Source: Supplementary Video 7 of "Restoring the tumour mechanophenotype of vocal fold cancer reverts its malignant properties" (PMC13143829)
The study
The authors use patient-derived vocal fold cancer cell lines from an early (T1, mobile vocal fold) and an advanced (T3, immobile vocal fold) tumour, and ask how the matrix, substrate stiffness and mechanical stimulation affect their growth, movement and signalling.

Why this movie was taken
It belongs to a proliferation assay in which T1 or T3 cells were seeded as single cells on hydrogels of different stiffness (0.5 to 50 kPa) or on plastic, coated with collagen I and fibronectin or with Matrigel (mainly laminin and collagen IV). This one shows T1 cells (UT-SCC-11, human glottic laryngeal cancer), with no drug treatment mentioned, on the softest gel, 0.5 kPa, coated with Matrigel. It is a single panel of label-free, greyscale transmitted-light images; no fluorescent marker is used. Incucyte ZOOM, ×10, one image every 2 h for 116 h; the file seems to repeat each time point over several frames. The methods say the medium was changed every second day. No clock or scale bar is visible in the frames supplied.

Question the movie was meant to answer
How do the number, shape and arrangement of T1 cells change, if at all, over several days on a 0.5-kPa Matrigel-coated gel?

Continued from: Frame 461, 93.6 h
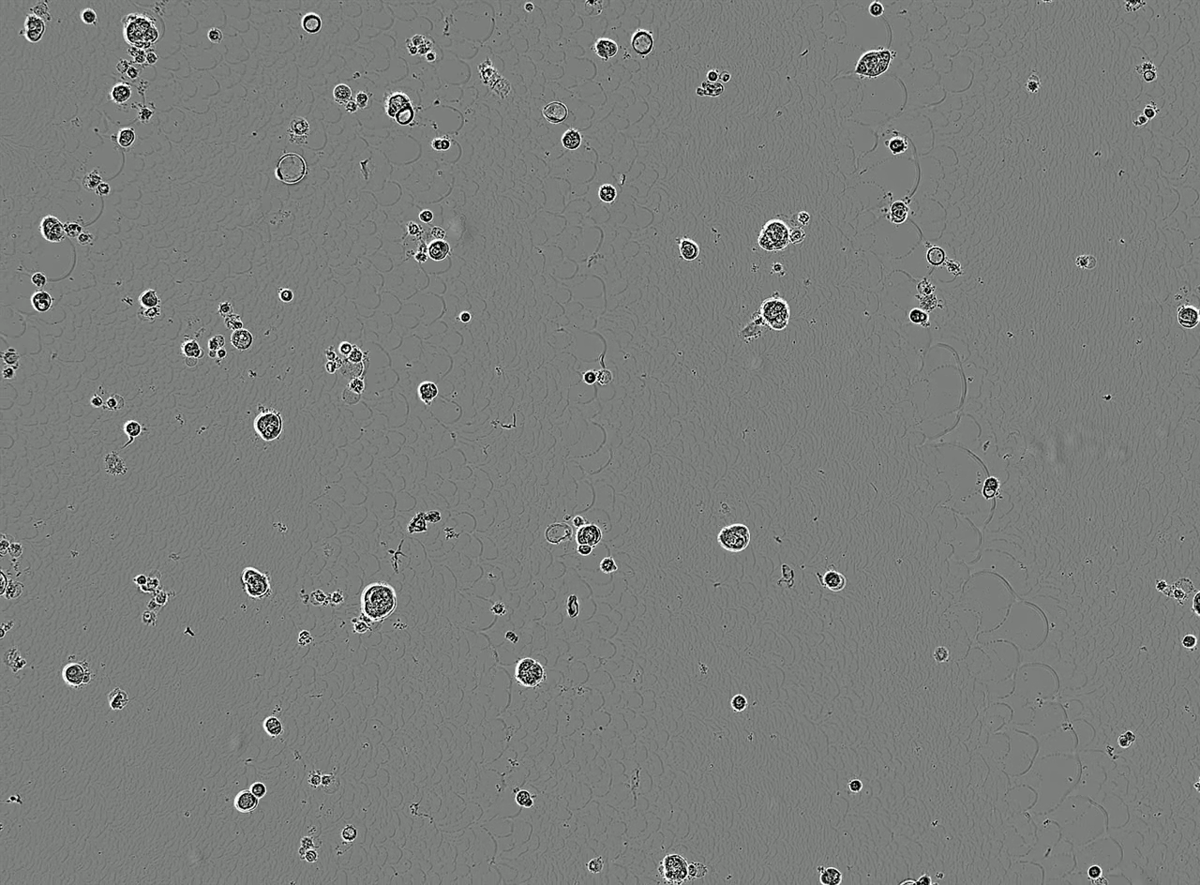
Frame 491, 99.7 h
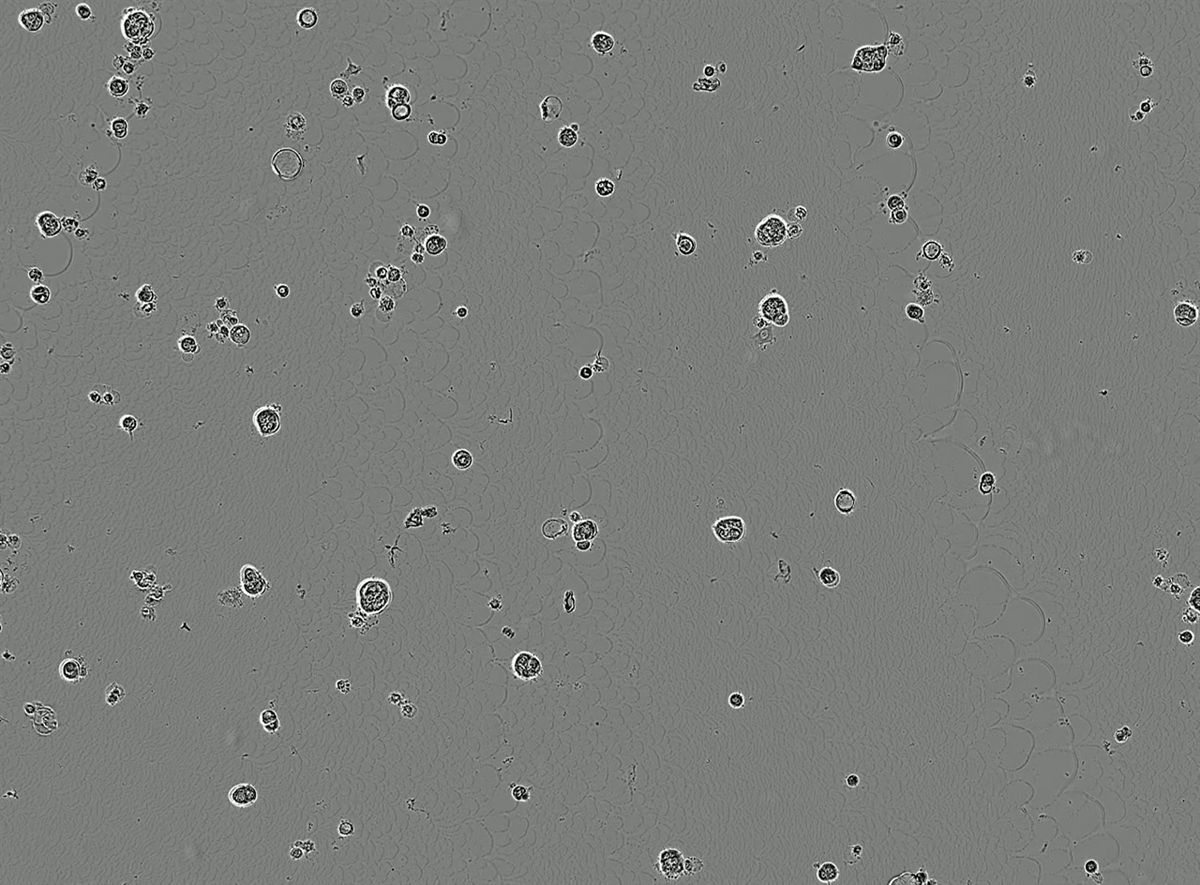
Compaction continues among cells that still grip the gel only weakly. Beside the lower edge of the field, a large and a small cell that had been touching draw into one smooth oval by 95.6 h and stay that way, again fitting cadherin contacts under cortical tension. The two-lobed bodies beside the scalloped matrix are pairs already present for about 20 h, so they are not new divisions. An oval body in the lower left is different: a cleft sharpens across it from about 95.6 h and it has two unequal lobes by 99.7 h, a possible slow division or two bound cells separating.

Motion of loose bodies remains passive and has stayed much more frequent since 93.6 h. One compact round body to the left of centre jumps several diameters by 95.6 h, then stays close by. A loose cluster around a pale bubble moves in steps until it lies beside the group above it by 99.7 h, without fusing. A thin-rimmed, probably dying cell apparently drifts across the centre.

The spread cell at the lower central aggregate is plain now: a narrow blade at 97.7 h, it is flat and star-shaped at 99.7 h, with its nucleus visible and short points on the gel. Spreading is thus possible late as well as early, but only for a rare cell beside an aggregate. Another pale shell crumples by 99.7 h, suggesting membrane collapse. The largest spheres barely change.

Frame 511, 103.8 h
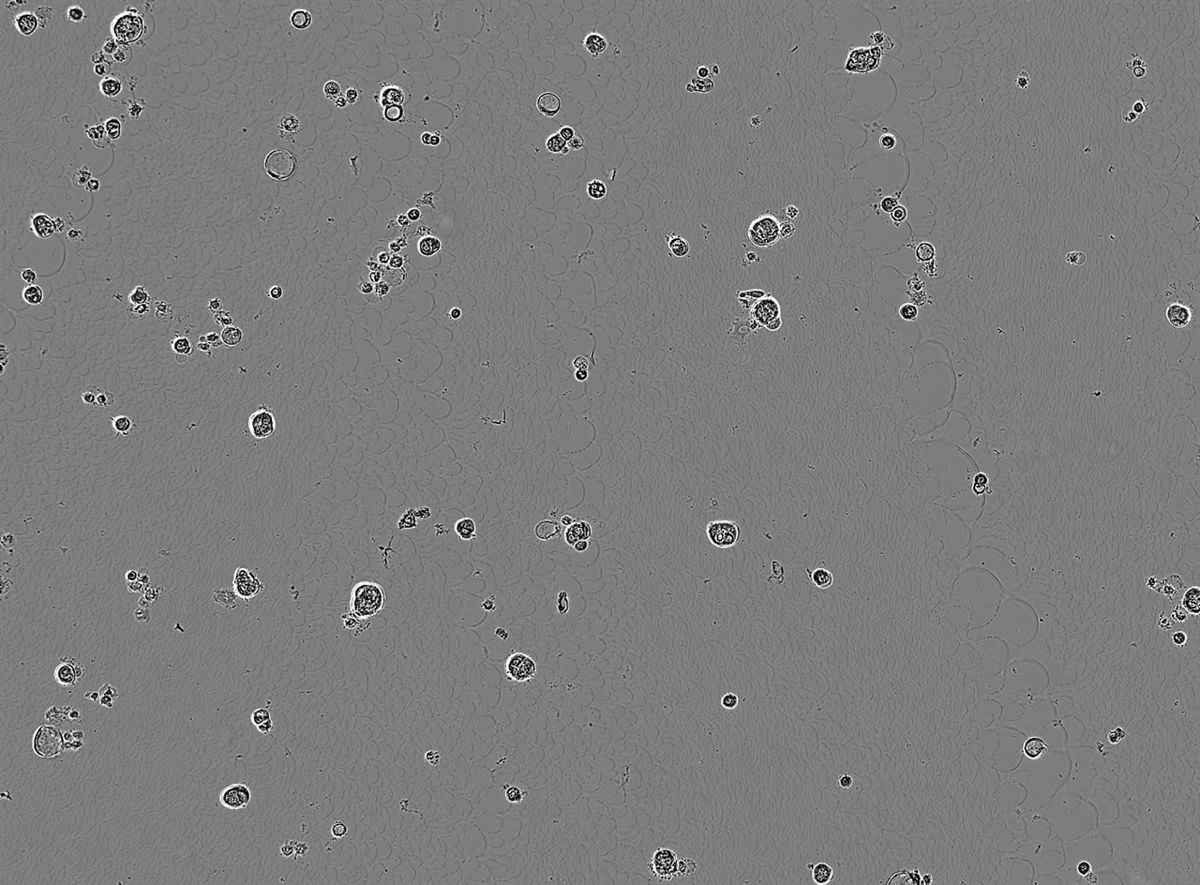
Weak anchorage again sets the pattern, with loose bodies moving while the large aggregates hold their shape and position. The thin-rimmed cell I saw drifting across the centre continues in the same direction, in two similar steps, until it reaches the scalloped matrix by 103.8 h. With no visible protrusion, it is probably being carried by fluid. The compact round body left of centre stays put until about 103 h, then moves several diameters toward a patch of debris, looking rounded and lumpy rather than spread.

Two different bodies now lie beside the lower central sphere. The flat cell remains on the gel at its lower edge, with a nucleus and an irregular outline at 101.8 and 103.8 h. A separate elongated body, joined to a small round one and a ragged crescent, arrives by 101.8 h and lies across the sphere's upper edge by 103.8 h. Since this second assembly turns as a whole without changing shape, it is more likely loose debris or a dead cell than a protruding one.

A round body near the top becomes a small cluster of lobes by 103.8 h because a neighbour joins it: a dark cell with a pale companion is already just above it at 101.8 h. The crumpled shell beside it now appears round, so my inference of membrane collapse was insecure; it may have rotated, refilled or been replaced.

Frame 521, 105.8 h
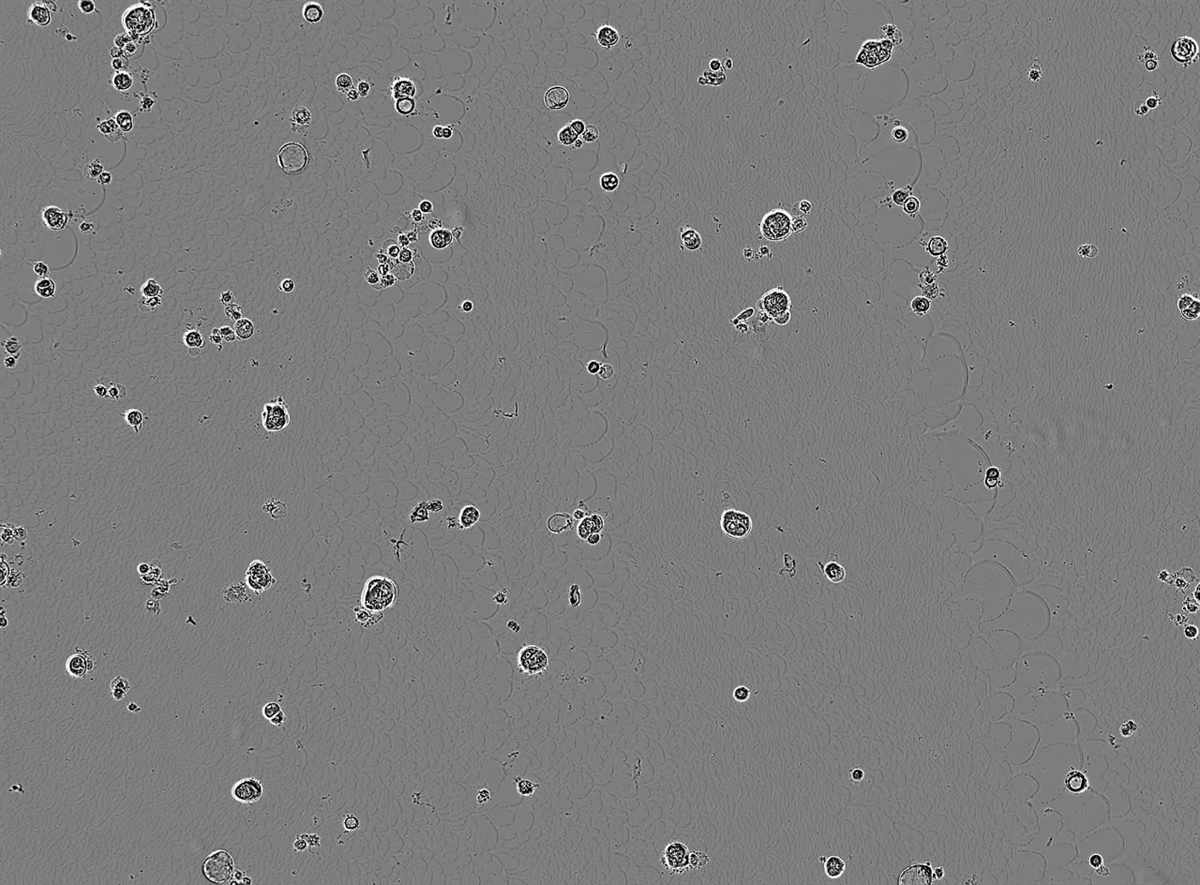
Fluid movement or plate handling is again displacing weakly held bodies, while well-anchored aggregates stay put. Nothing changes until 105.2 h. By 105.8 h the whole field has shifted, and beyond that shift several bodies have moved the same way: the thin-rimmed cell at the scalloped matrix, a lobed body near the lower edge and, much farther, apparently the large pale shell from the lower left. A shared direction argues for flow, not crawling. This comes only about 12 h after the 93.6 h disturbance, too soon for another alternate-day medium change, so handling may explain both.

The elongated body on the lower central sphere now lies at its lower side with its ragged companion, the same shape as before, strengthening the case that it is loose material carried by fluid. The flat cell at that edge is only faintly resolved among the granules. The displaced thin-rimmed cell looks darker and lumpier, so my earlier reading of it as dying was uncertain.

The large spheres remain cohesive, although one left of centre acquires a lobed, ragged edge, perhaps by rolling or shedding cells. No division is clear.

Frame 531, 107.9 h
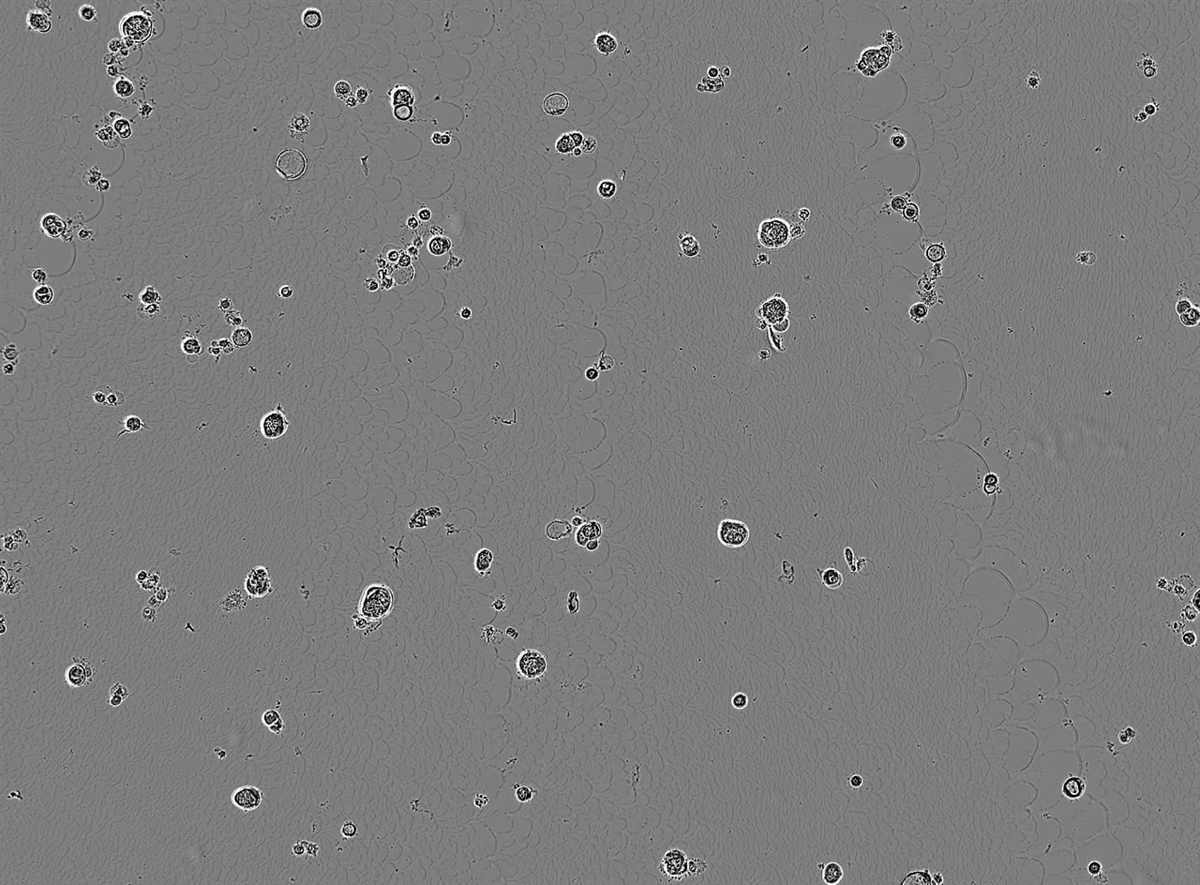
Weak attachment to the gel still separates anchored aggregates from loose cells and debris. Everything holds until about 106.8 h; by 107.9 h several bodies have moved well beyond the slight field shift. A compact oval cell or small cluster in the central lower region slides more than its own diameter but leaves its granular neighbour behind. It stays rounded with no visible protrusion, so flow or rolling fits better than crawling. A large pale shell at the lower edge and a round body near the upper right edge vanish, probably carried out of view, so these losses need not be deaths.

The loose elongated body leaves the lower central sphere: a body of the same shape, with its small round part and ragged companion, now lies many cell diameters away beside a round body in the lower right. The curved blade now extending beneath the sphere is therefore something else, most likely the flat cell narrowed to a spindle or seen edge-on.

The lobed sphere left of centre is rounder again, favouring rolling or compaction over the cell shedding I suggested at 105.8 h. Thin spikes around one small round cell to its left point in different directions from one time to the next, as short protrusions would, although attached fibres are not excluded. No division is clear.

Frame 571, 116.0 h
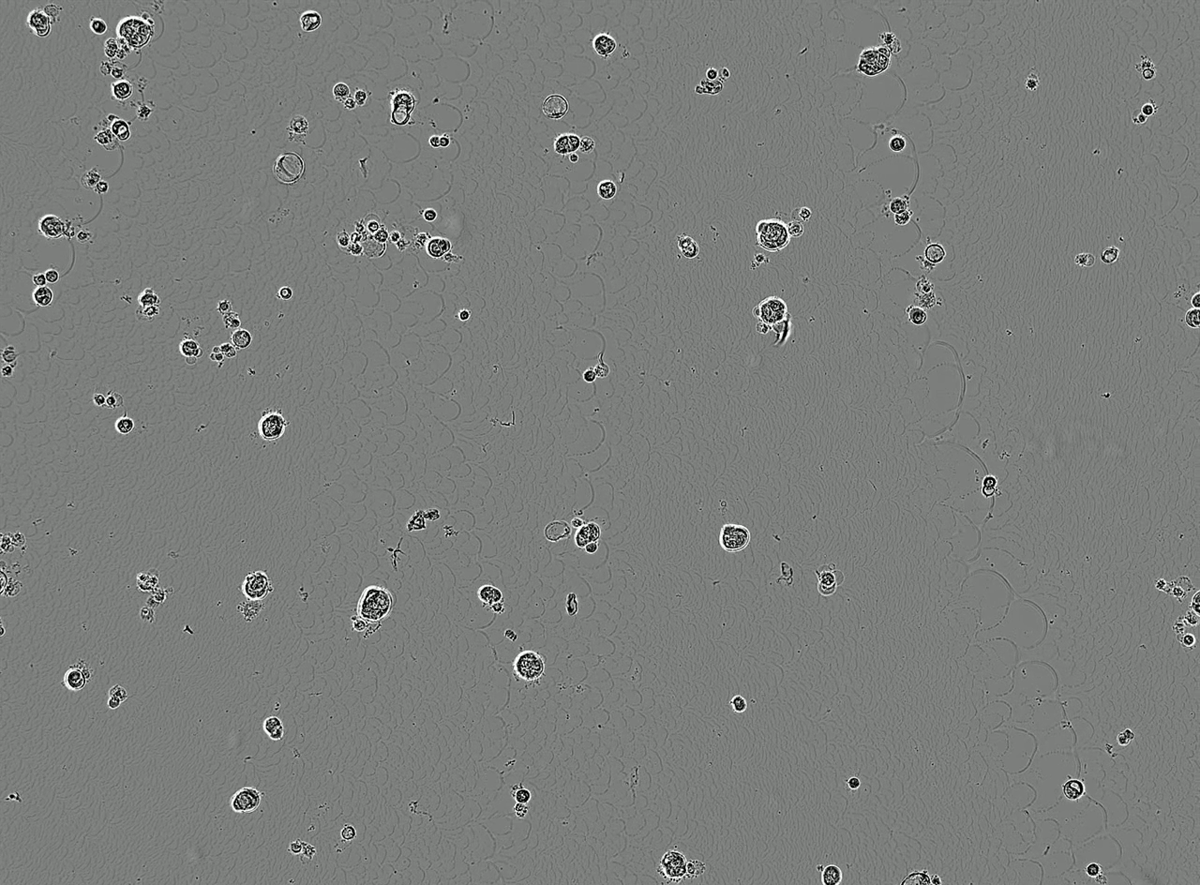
Cohesion and weak anchorage persist to the end. The compact oval cluster I followed at 107.9 h turns on its side by 110.5 h, moves several small-cell diameters by 111.9 h and then stays beside a small spiky body. A granular corpse circles the small central round cell while that cell barely moves, so the corpse is tethered to the cell but carried by fluid. The loose cluster around a pale bubble is also rearranged without compacting.

Close contacts keep tightening: a large doublet in the upper left shares one elongated outline by 116 h, and a lobed cluster in the lower left becomes a compact oval. The lone round cell with spikes still carries one at 116 h, now on a different side, so protrusion without spreading is likely. The thin cell at the lower central aggregate broadens near 112–114 h and is a curved blade against the sphere at 116 h.

No division is clear. Over nearly five days, T1 cells on this soft Matrigel-coated gel have formed scattered aggregates, mostly round, with one angular and anchored beside the scalloped matrix. They show occasional probable divisions, a rare flat cell attached to an aggregate, and no lasting spread colony. Merging and drift make outline counts a poor measure of proliferation.

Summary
On this soft, Matrigel-coated gel, T1 cells hold each other more firmly than they hold the matrix. At 0 h nearly all were round, as singles, pairs and loose groups. From 2 to 14 h these drifted together, compacted and fused into smooth aggregates, probably through E-cadherin contacts and actomyosin tension, neither of which is labelled here. Spreading was rare but not absent. Two cells were flat by 2 h, each beside a central cluster. One stayed until about 40.7 h. At the lower cluster a thin, nucleated cell, probably the same one throughout, alternated between flat and spindle or edge-on views to 116 h. From about 57 h one aggregate in the upper right became lemon-shaped with pointed, anchored corners. Isolated round cells probably divided near 24–27 h and 78 h; one early pair lost a member to fragmentation. Other cells broke into granules, mainly between 23 and 55 h, suggesting apoptosis. Loose bodies were rearranged near 41–49 h and most strongly at 93.6 h, after which they kept moving to the end while most large aggregates held. Medium changes or plate handling could explain this.

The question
The movie answers this partly. Shape and arrangement are clear: separate round cells at 0 h become scattered, compact aggregates by 34.6 h, and these persist to 116 h without a spread colony. Number is not clear. Separate bodies, including some debris, fall from about 120 at 0 h to about 100 at 6 h by merging, stay near 95 until 92 h, and end near 75 after the late disturbance. Growth is modest: the upper-right aggregate covers about 60–70% more area at 65–90 h than near 25–30 h, and the lower central sphere about 20% more at 116 h than at 93.6 h, after losing its satellites. Cells inside cannot be counted. In the companion film on a 50 kPa gel with the same coating, T1 cells are mostly spread from the first frame and form large flat colonies, the textured area more than tripling, against a rise of about a quarter here. On a 0.5 kPa gel with collagen and fibronectin, some start spread but most are round by 14 h. Softness, more than Matrigel, therefore seems to limit spreading, although these are single films. In ovarian cancer, spheroid disaggregation likewise depends on substrate rigidity (PMC5940803).

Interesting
Single cells seem to survive without spreading. Several stay round in nearly the same place from 34.6 to 116 h, and a few probably divide. In other tumour cells, aggregation in suspension promotes survival and proliferation (PMC2820017), but these cells are alone, so anoikis resistance or laminin signalling without traction is possible. Confidence is moderate; caspase and nuclear reporters, with integrin β1 or β4 blockade, would test it.

Some lone cells become pale, thin-rimmed shells over days. One in the upper left roughly doubles in diameter between about 15 and 90 h while keeping a dark crescent, and one in the lower right swells until about 41 h, then is compact and dark again by 61–75 h. I called such bodies dying, but giant vacuoles that can empty fit at least as well. Confidence is moderate; membrane dye, propidium iodide and confocal imaging would distinguish these.

The rare flat cell stays bound to its aggregate yet does not recruit others to spread, suggesting that neighbours outcompete the matrix. Confidence is low, as its identity between frames is inferred. Tracking labelled cells while blocking E-cadherin or myosin II, with traction imaging, would test this.

